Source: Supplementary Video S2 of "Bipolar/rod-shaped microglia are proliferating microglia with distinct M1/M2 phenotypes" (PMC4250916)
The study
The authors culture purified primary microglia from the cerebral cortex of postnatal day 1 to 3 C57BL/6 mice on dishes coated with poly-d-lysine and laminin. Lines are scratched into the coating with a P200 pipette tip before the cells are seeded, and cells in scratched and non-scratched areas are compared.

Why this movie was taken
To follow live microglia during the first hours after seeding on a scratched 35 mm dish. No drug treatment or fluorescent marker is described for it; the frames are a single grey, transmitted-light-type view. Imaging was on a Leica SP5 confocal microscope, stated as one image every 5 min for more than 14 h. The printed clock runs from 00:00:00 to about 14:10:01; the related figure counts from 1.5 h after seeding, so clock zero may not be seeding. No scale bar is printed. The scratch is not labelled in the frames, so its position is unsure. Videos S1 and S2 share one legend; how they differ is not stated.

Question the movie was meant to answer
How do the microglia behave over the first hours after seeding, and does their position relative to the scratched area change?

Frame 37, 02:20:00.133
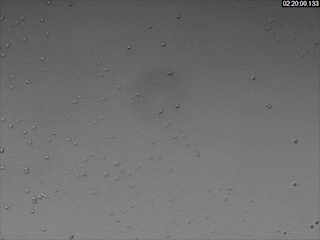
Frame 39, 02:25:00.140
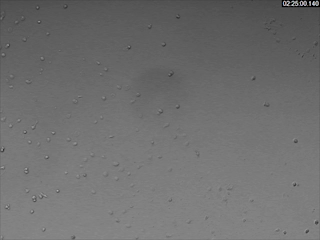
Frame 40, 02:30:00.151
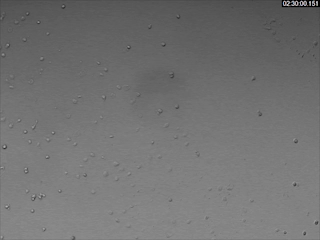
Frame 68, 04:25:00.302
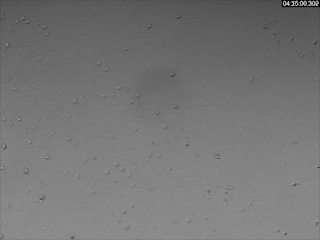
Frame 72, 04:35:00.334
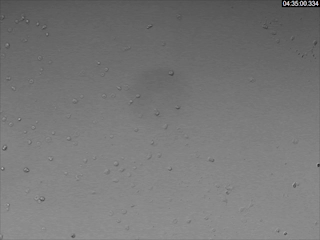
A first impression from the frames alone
Stretch, snap back, brighten, then ring: a repeated sequence before fading. Seen: the tapered cell extends a process, withdraws it, becomes round and refractile, then is a ring around 03:00. Its left neighbour is star-shaped near 03:10, a thin spindle near 03:35, a compact refractile oval near 04:00 and a ring by about 04:20. The former crescent cell also contracts before it becomes a ring. Inference: this may be an ordered terminal programme, in which a failed polarisation attempt is followed by contraction and rupture, and not three unrelated events. Polarised shape would then mark cells about to be lost.

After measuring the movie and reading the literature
Dying microglia round up, brighten, then fade
In this film most of the mouse microglia that fade (48 of 65 measured) first become brighter over about 20 minutes and then within a few minutes turn into faint, motionless rings, but only about four in ten are seen to stretch first, so a stretched shape is not shown to mark a cell about to die.

Nothing in this film reports membrane integrity, caspases, calcium or myosin, so cell death and its mechanism are inferred. The test that the 'polarised cells are about to be lost' claim most needs came out against it: followed forward, 20 of 111 elongated and 49 of 269 non-elongated track windows faded within 20 frames, 18% each.

What is seen is solid. All three cells named by the first reader change as described, and a fourth does the same. The field does not drift and neighbours are unaffected, so focus and compression are poor explanations. Across the movie I curated 75 fade events. In 48 of 65 measurable cells contrast rose more than 1.2-fold in the last 25 minutes or so; in the same cells this was 32 of 45 before fading and 9 of 45 earlier. The detector favours cells that were bright just before, which may raise this figure. Contrast then fell within one or two frames, and the remaining patch was still recognisable 40 frames later in 68 of 70 events. A compact, bright stage followed by sudden, lasting fading is therefore a repeated sequence, best read as lytic-type death.

Stretching is not a general step. By eye, 25 of 65 fading cells showed a clear process or spindle and 40 did not. The same cells stretched more often shortly before fading than earlier (18 v 7 of 45, p=0.013), but I had seen the events before scoring. The automated measure gave 12 v 9 of 45, p=0.94; it agrees only moderately with the eye (AUC about 0.72), so its null is weak too. The apparent order, shape peak before brightness peak in 50 cells and not in 14, is expected because brightness peaks near the end. Beads left at some former tips also fit uneven shrinkage of a failing cell.

Video S1 shows similar fades by eye, uncounted, with elongated cells persisting along the scratch. The source passages I read treat the films as migration; Figure 3 appears to use this field, and Figure S1 shows a different experiment. Zebrafish microglia are already reported to retract, round up and burst, and macrophages to round or swell before rupture. What remains new is small: a label-free example in cultured mouse microglia. A membrane-integrity dye with masked shape scoring, and an unilluminated dish, would settle the rest.

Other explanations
1. Optical artefact (focus, drift, compression, duplicate frames): about 3%. Against: stable field, asynchronous fades, unaffected neighbours.
2. Flattening and spreading of a living cell: about 12%. For: a ring is also how a flat cell looks. Against: change within one or two frames, patch unchanged 40 frames later in 68 of 70.
3. Ordinary motile shape changes that happen to precede death: about 55% for the stretching. For: 18% v 18% forward, 12 v 9 of 45 automated; elongated cells remain along the scratch in S1. Against: 18 v 7 of 45 by eye.
4. Uneven shrinkage of an already failing cell, leaving fibres or beads: about 30% for the stretching. For: beads at former tips in several cells, not counted.
5. Cause of death (light, stage conditions, seeding stress): not testable here.

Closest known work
Nearest: PMC11524473 (opened by keyword). Zebrafish microglia, filmed every 5 min: most dying cells stopped, retracted all processes, rounded up and burst, read as necroptosis (n=10 cells). Same: retraction, rounding, sudden loss. Different: in vivo, fluorescent, and processes are present from the start. Left as new: only a culture example in mouse cells without a label, and the untested idea that a transient stretch comes first.
PMC6294780 (opened by keyword): macrophages round up before necroptotic rupture, or swell from about 13 min before pyroptotic rupture; death was induced.
PMC6994697 (opened by keyword): label-free lytic v apoptotic death in prostate cell lines.
PMC4917827 (opened by keyword): same group's laminin follow-up; no relevant passage found.
None of the passages I read tests stretching as a predictor of death.

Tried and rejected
Threshold segmentation of elongation (event v control AUC 0.51, merged touching objects), replaced by local-peak moments, which miss the stretch at x42, y59. Surviving-track controls, some already rings, replaced by same-cell windows. Automated ghost detector, not specific. Peak-order test, uninformative because brightness peaks near the end by nature of the events. Eye scoring was by one reader who had already seen the event sheets.

